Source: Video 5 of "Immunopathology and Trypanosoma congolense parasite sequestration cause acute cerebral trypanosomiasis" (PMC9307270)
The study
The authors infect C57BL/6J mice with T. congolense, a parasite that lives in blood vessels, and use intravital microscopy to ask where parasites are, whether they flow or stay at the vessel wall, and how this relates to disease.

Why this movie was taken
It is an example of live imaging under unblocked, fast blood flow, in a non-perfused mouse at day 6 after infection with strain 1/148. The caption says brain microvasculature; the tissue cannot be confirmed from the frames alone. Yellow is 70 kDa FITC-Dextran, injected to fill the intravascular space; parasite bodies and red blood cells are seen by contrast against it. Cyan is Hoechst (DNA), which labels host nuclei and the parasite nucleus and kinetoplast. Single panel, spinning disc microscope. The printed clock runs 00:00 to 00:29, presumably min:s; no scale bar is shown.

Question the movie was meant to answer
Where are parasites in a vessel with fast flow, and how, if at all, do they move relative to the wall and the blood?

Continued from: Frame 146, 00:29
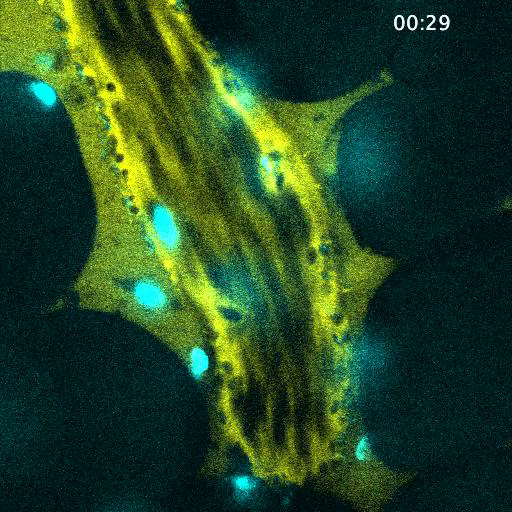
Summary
The vessel carries red cells fast along its axis, while a dextran-filled plasma layer lines the endothelium and widens or thins as red-cell packing changes. At this margin, where drag is lowest, flagellar attachment known from other work (PMC11865532) could retain *T. congolense*. From 00:00 to 00:29, many small dye-excluding bodies keep their places on both walls while red cells smear and rearrange completely every second. A Hoechst-tinted body opposite the elongated nucleus persists throughout, against the wall. Two profiles next to it have bright plasma on their tissue-facing side too, so they probably lie in the lumen. Many disappearances, around 00:07–00:11 and 00:25, were focus shifts or masking, because the profiles returned in place.

One probable parasite was mobile. Paired Hoechst-positive spots, consistent with nucleus and kinetoplast, appeared at 00:13, stayed nearly still until 00:15, then travelled in one direction along the wall, passed the persistent body at 00:22–00:23 and lay in the lumen, or on its upper or lower curve, by 00:27–00:29. Their nearly constant separation supports one cell, although no Hoechst spot marks it at 00:17. It covered about five and a half lengths of the elongated nucleus in 16 seconds. If the spot separation is the 3.75 µm nucleus-to-kinetoplast distance measured on smears of slender forms (PMC3671449), that is roughly 90 µm, or about 6 µm/s and more than eight body lengths.

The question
The movie answers this partly. Probable parasites lie at the vessel margin, and one moves far more slowly than the red cells. The sequence from 00:13 to 00:29 is the best evidence; the comparison of 00:00, 00:12, 00:17 and 00:29 shows the bodies that hold position. The distance travelled excludes swinging about one fixed anchor, but neither attachment point nor flow direction is resolved, so crawling, dragging and rolling remain open. Nor does it show that every fixed body is a parasite. Parasites carried in the fast stream would be smeared beyond recognition, so their absence cannot be concluded.

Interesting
1. The round profiles beside the elongated nucleus barely move for 29 seconds. In another movie of this study, parasites held in a vessel bend and change shape within seconds, while small round dye-excluding holes outside vessels stay fixed. Many fixed profiles here may therefore be endothelial or perivascular structures, such as vacuoles or droplets. I am confident in the stillness and unsure of identity. Fluorescent parasites, an endothelial membrane marker and uninfected controls would test this.

2. The mobile cell moves unevenly, in one axial direction, and its smaller spot, probably the kinetoplast near the rear, leads in most frames. In *T. brucei* the flagellum leads in ordinary forward swimming (PMC3499580), and free *T. congolense* in blood films swims forward at around 20 µm/s (PMC4752354). A cell slipping downstream while its flagellum trails and grips the wall would explain both the order and the slow pace; backward swimming is an alternative. The motion is secure, the order fairly secure, the cause a guess. Flow tracers, fast volumetric imaging, a flagellar label and brief flow arrest would separate these.

3. Dextran fills spaces outside the vessel, between large, dark, adipocyte-like cells, already at 00:00. A pancreatic movie of the same study shows similar dextran-filled corners between large dark cells, so the pattern is not specific to brain. I am fairly confident dextran is extravascular, but not that infection caused leakage. Timed dextran injection in infected and uninfected mice, with lipid staining, would test both.

